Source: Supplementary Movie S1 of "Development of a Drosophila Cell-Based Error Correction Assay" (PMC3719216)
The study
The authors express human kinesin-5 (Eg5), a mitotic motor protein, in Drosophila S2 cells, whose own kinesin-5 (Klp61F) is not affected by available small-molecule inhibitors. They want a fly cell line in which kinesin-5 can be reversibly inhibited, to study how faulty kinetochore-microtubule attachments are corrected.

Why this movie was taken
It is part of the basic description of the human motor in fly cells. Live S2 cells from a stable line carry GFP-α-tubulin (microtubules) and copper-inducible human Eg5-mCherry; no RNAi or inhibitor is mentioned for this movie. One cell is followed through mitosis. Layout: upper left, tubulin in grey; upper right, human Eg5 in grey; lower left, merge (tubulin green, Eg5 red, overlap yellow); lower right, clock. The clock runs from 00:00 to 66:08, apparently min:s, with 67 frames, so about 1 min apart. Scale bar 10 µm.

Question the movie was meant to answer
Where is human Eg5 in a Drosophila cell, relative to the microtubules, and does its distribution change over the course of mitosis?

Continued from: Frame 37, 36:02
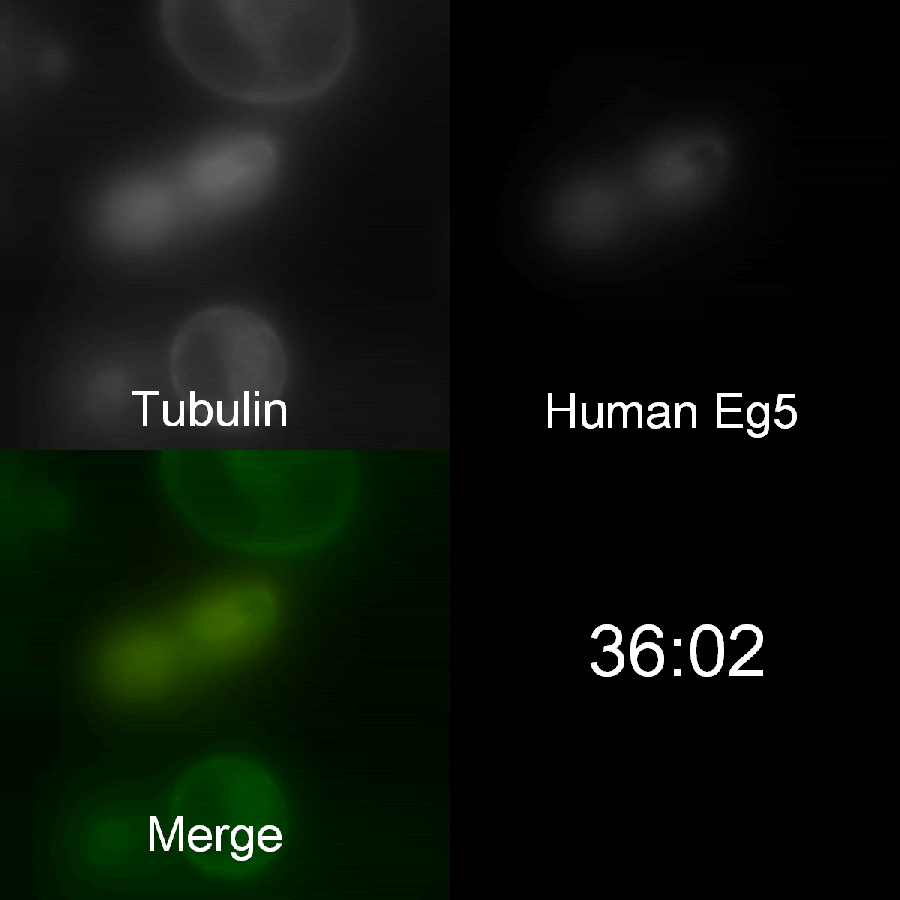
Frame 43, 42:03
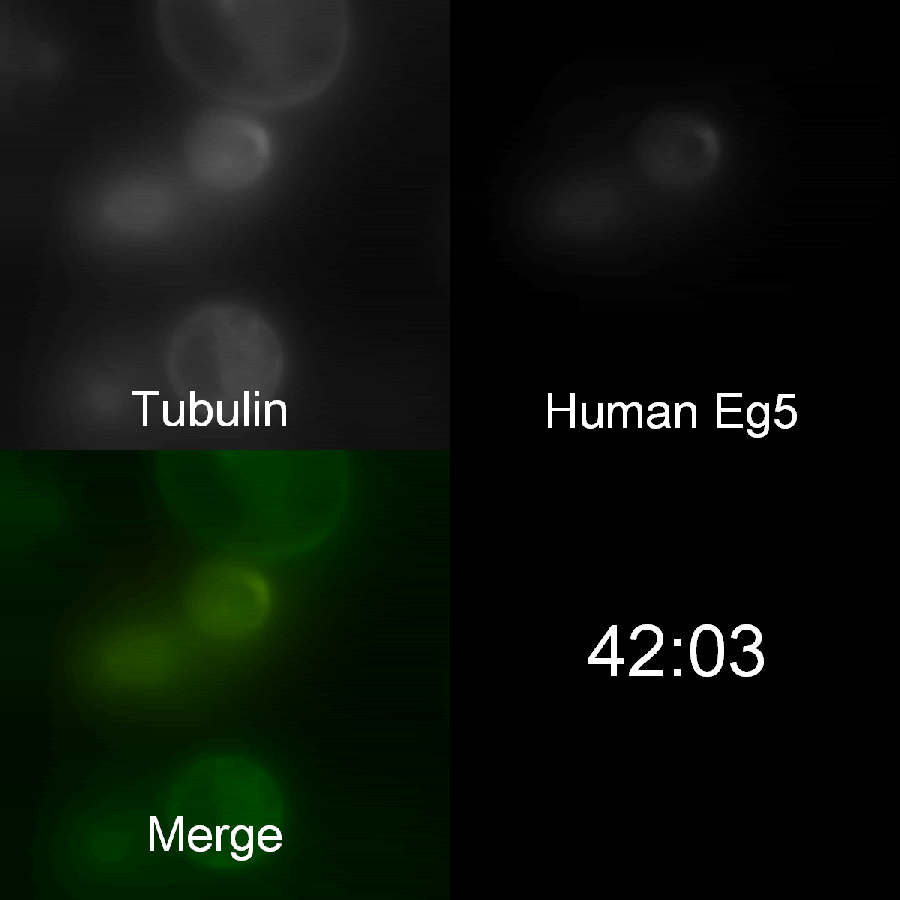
The cell is completing division into two daughters. The waist seen earlier deepens steadily until, by about 40:03, two rounded bodies are separated by a dim gap, which supports furrow ingression. Abscission cannot be claimed: no midbody bundle is resolved between them, but one daughter is well out of focus and the division site itself is blurred, so a bridge could be missed.

In the sharper daughter, the Eg5-poor patch near the old spindle pole persists and appears to broaden, with tubulin less depleted there. That favours a reforming nucleus that shuts out the motor more strongly than tubulin, echoing their different entry at prophase.

Along the patch's outer side, tubulin condenses into a crescent from about 38:02 that is still there at 42:03, probably microtubules from the inherited centrosome curving around the nucleus. Eg5-mCherry marks the same crescent, so some motor still associates with microtubules, or lies close to them, as mitosis ends. Elsewhere Eg5 looks faint and diffuse, but this cannot be read as release from microtubules: the central spindle region is out of focus, and the cell's total Eg5 signal keeps falling at its earlier 2% per minute, as expected of bleaching. That steady decline also gives no sign that the motor is rapidly degraded at mitotic exit.

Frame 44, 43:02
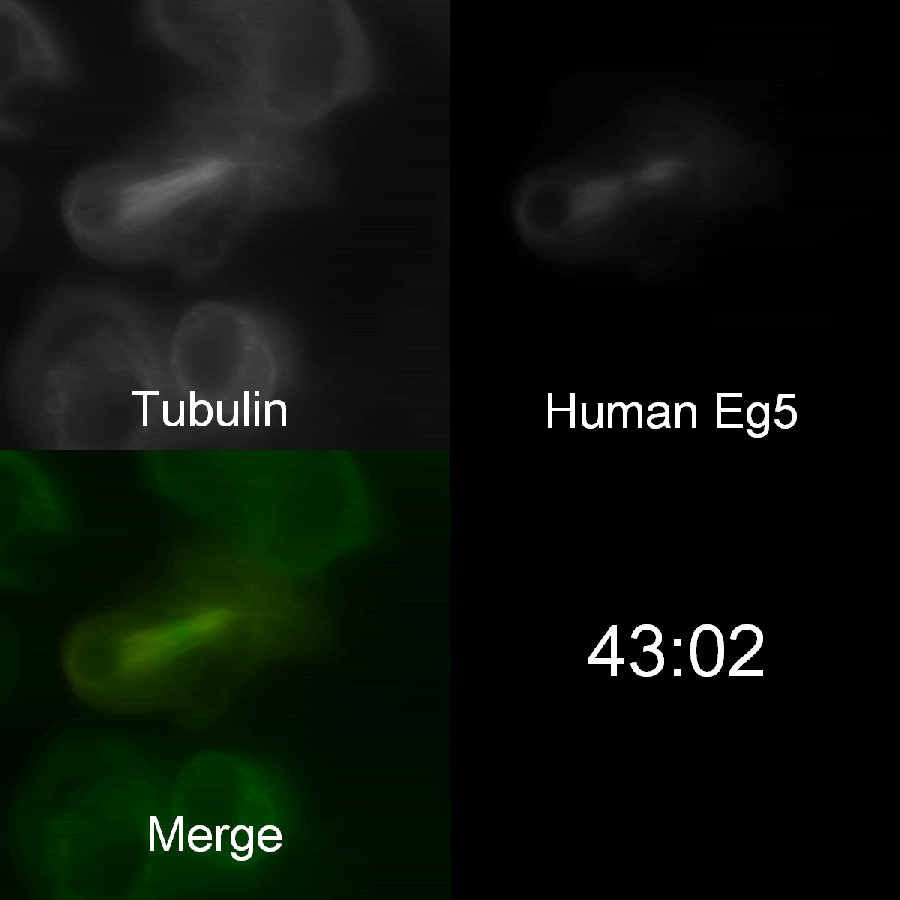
The two daughters are still joined by a dense central spindle, which the cell must have built earlier. Every neighbouring cell changes appearance in the same minute, so a focal shift has exposed this bundle rather than the cell assembling it now. Its microtubules start beside a round, Eg5-poor region in the daughter that had been out of focus, probably its reforming nucleus, and run through the division site toward the other. They are not yet a compact midbody, so abscission has not happened.

Eg5-mCherry lies along both halves of the bundle but drops to about 60% of its flanking level at the middle, where tubulin remains strong. Local microtubule loss or bleaching therefore cannot explain the gap. A second cell of the same line, filmed in steadier focus, shows the same gap from shortly after anaphase onset, so it is not peculiar to this cell or this focal plane. Plus ends overlap here in other cells, so this plus-end motor is probably kept out, perhaps by other crosslinkers such as Feo or Pavarotti, or held on the flanks.

Much of the motor therefore still binds microtubules well after anaphase.

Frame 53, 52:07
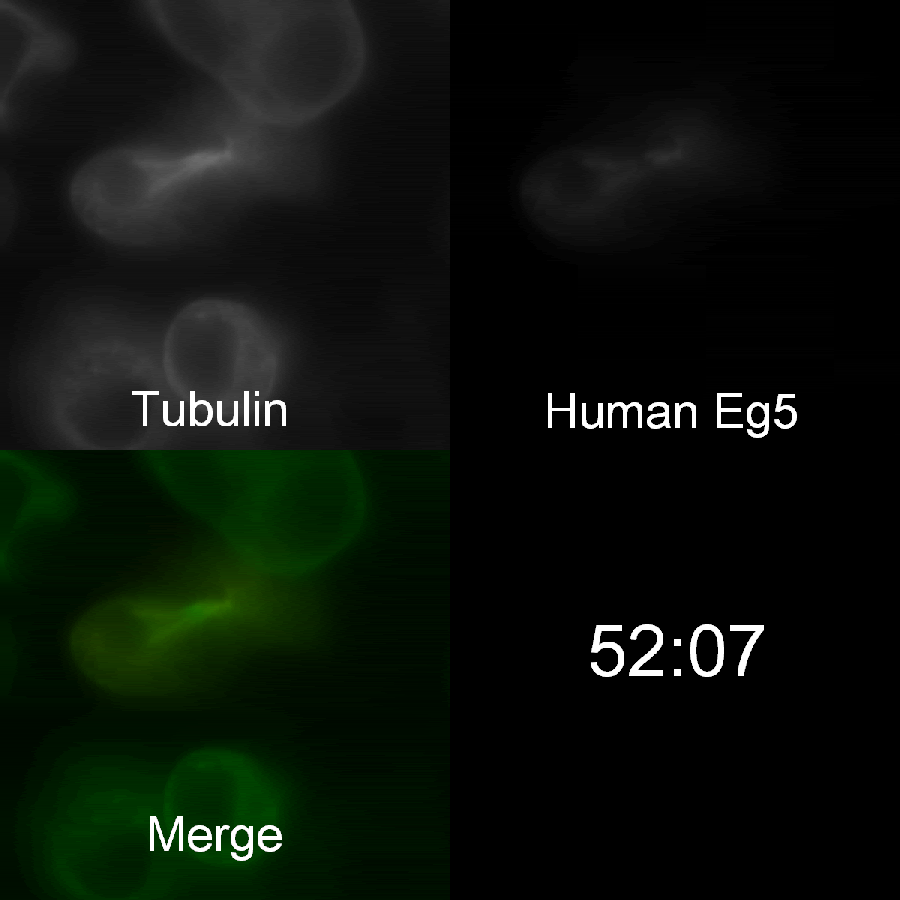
The daughters are compacting their central spindle: the broad array of parallel bundles narrows at the division site from about 2.3 to 1.8 µm and becomes a single strand, brightest near that site. This fits a constricting ring bundling microtubules by squeezing them together, helped by crosslinkers and loss of unbundled fibres. No discrete midbody or break is resolved, so abscission is still not shown.

In the daughter that came into focus at 43:02, the Eg5-poor region becomes larger and lies closer to the division site, while the strand's near end forks around it. The reforming nucleus is probably expanding and moving inward, pushing microtubules aside, though focus affects its apparent size. The other daughter briefly shows a similar faintly rimmed region, probably its own nucleus.

Eg5-mCherry still flanks a tubulin-rich gap, so its exclusion from the presumed overlap persists as the bundle compacts. The two flanks become unequal: the motor fades along the forked side next to the nucleus and stays brighter on the side of the other daughter. The overall dimming keeps to the steady decline seen since prometaphase, so it is probably bleaching rather than release at mitotic exit.

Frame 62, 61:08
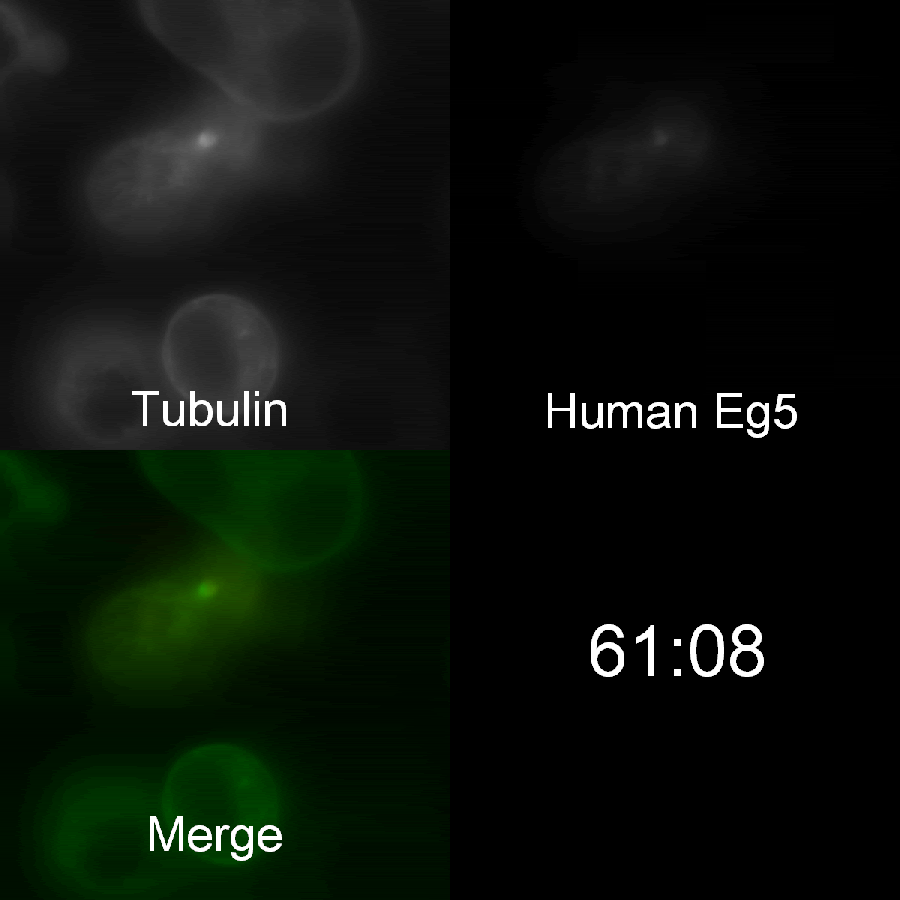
The daughters have reduced their central spindle to what is probably a midbody. Tubulin brightens into a spot at the division site by 55:07, and the strands leading to it then fade over several minutes, leaving a compact focus by 61:08. Antiparallel crosslinkers probably protect the overlap while flanking microtubules depolymerise or splay into the cytoplasm, although a focal shift may exaggerate their loss. The focus persists and the daughters stay close together, so abscission is still not shown.

A small Eg5-mCherry spot sits next to the midbody rather than on it. Its peak lies on the side of the less sharp daughter, about 1.4 µm from the tubulin peak at 55:07 and still about 0.6 µm away at 61:08, while at the tubulin peak itself Eg5 is much weaker. The spot is thus probably the remaining flanking pool, drawn closer as the bundle shortens, and the pool on the other side has faded. The motor still seems to be kept out of the overlap. Elsewhere Eg5 is faint and diffuse.

In the sharper daughter, the Eg5-poor nuclear region is clearly outlined until about 56:07, then gives way to mottled signal. The focal plane has probably left the nucleus; this is not evidence that Eg5 entered it.

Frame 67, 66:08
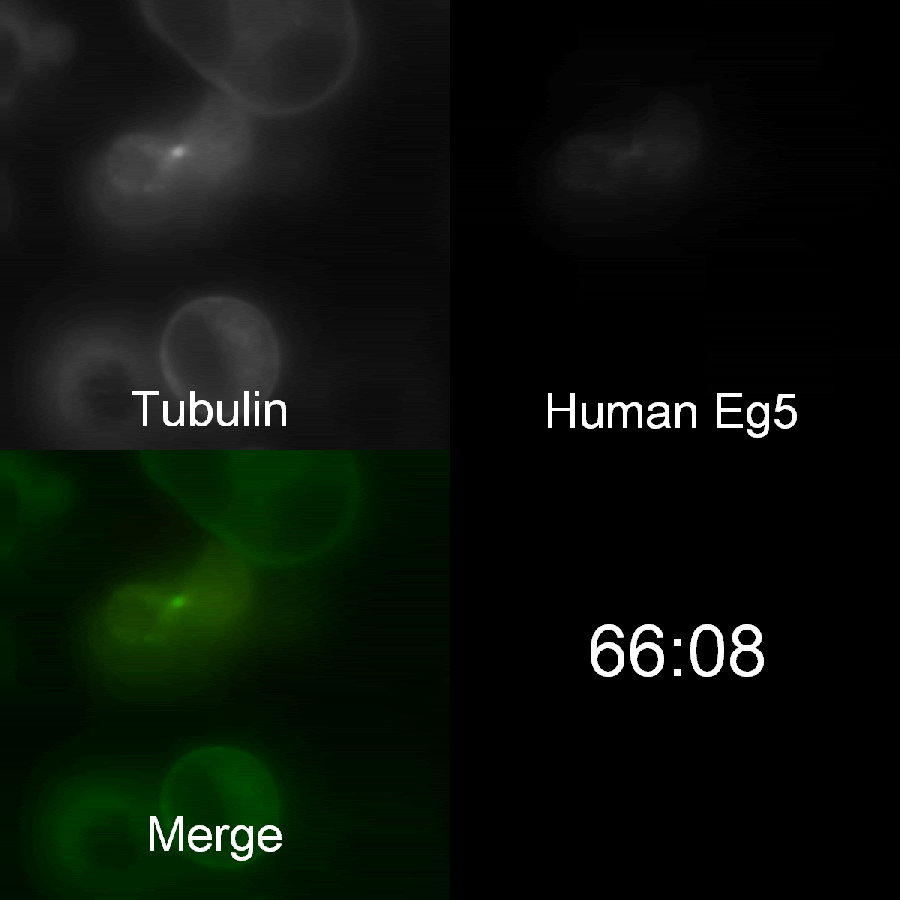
The daughters remain joined by a persistent midbody, so the movie ends before any visible abscission. Tubulin stays concentrated in a compact focus with short strands tapering away from it, as expected of stable, crosslinked microtubules. The focus shifts toward the sharper daughter by about a quarter of a neighbouring cell's diameter. Adjacent cells barely move, so the daughters are probably reshaping or tugging on the bridge.

A round, tubulin-rimmed region reappears beside the midbody in that daughter, with Eg5-mCherry faintly following its rim. This is probably the nucleus returning to focus, which supports focal drift as the cause of its earlier disappearance. A small tubulin spot on the rim could be the centrosome.

The Eg5 spot beside the midbody weakens to about half its earlier contrast, more than bleaching over five minutes would give, while tubulin stays bright; it remains offset by about half a micrometre, so the midbody core does not recruit the motor strongly. Over the movie, human Eg5 binds fly microtubules and moves from asters to half-spindles, briefly back toward the poles in early anaphase, then to the flanks of the central spindle, with a last trace beside the midbody as its signal fades.

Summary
Kinesin-5 crosslinks microtubules, walks toward plus ends and can slide antiparallel microtubules apart to support a bipolar spindle. This S2 cell goes from prophase to a persistent midbody in 66 minutes with human Eg5 present. At 00:00 two asters flank a closed nucleus. From 01:00 tubulin enters the nuclear space; Eg5 follows at about 03:00, and the poles draw in from about 10 to 7.2 µm. Fibres then fill that space, and by about 12:00 the poles are 13 µm apart. They draw in to about 11.5 µm by 19:02 as the plate forms. Metaphase, inferred from a dark band across the spindle, holds from about 18:00 to 29:00. Anaphase begins between 29:02 and 30:02, and the whole spindle lengthens from about 10 to 14 µm, mostly by 32:02. A waist appears from about 35:02, and two daughters are distinct by about 40:00. The central spindle they share narrows, and by 61:08 it is probably a midbody that remains at 66:08; abscission is not seen. The cell's own Klp61F is presumably active, so the movie cannot assign any of these forces to Eg5.

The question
The movie answers clearly that human Eg5 associates with fly microtubules and that its pattern changes during mitosis. It concentrates at both asters at 00:00, extends along spindle fibres with a poleward bias by 07:02, and fills both half-spindles but not the chromosome band at 19:02 and 28:02. It gathers toward the poles again at 30:02 and 31:02, then leaves them within about two minutes. It lies on either side of a tubulin-rich gap in the central spindle at 43:02, and a last small spot sits beside the midbody, not on it, at 61:08. A second cell of the same line shows the same move from poles to central spindle flanks. The late dimming is mostly explained by bleaching: total Eg5 signal falls by about 2% per minute from prometaphase onward, with no step at anaphase or mitotic exit. Whether some motor is also released from microtubules stays open. Interphase location is not answered, since neighbours lack visible Eg5. This movie does not test function.

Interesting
1. Eg5 is low in the middle of the central spindle (43:02 to about 54:00) although tubulin is strong there, and later it peaks about 0.6 µm to one side of the midbody. The overlap may exclude this plus-end motor. I am confident of the gap, which a second cell repeats, but not of its cause. Test: co-image Feo, deplete Feo or Pavarotti, and compare tagged Klp61F.

2. Tubulin enters and then concentrates in the nuclear space about two minutes before Eg5 appears there. Soluble tubulin is known to collect there in S2 cells after openings form in the envelope (PMC6003134), but Eg5's delay is less expected. The remaining envelope may pass dimers before tetramers, while something retains tubulin. The order is fairly secure; the mechanism is a guess. Test: co-image an envelope marker with inert tracers of different sizes, and photobleach tubulin in the space.

3. The poles converge by nearly 3 µm as the nucleus opens, then separate as fibres fill the space. Inward forces may win until overlaps form. Confidence is moderate, because tilt could shorten the apparent distance. Test: track centrosomes in 3D after depleting Ncd or dynein, or after inhibiting Eg5 in cells depleted of Klp61F.

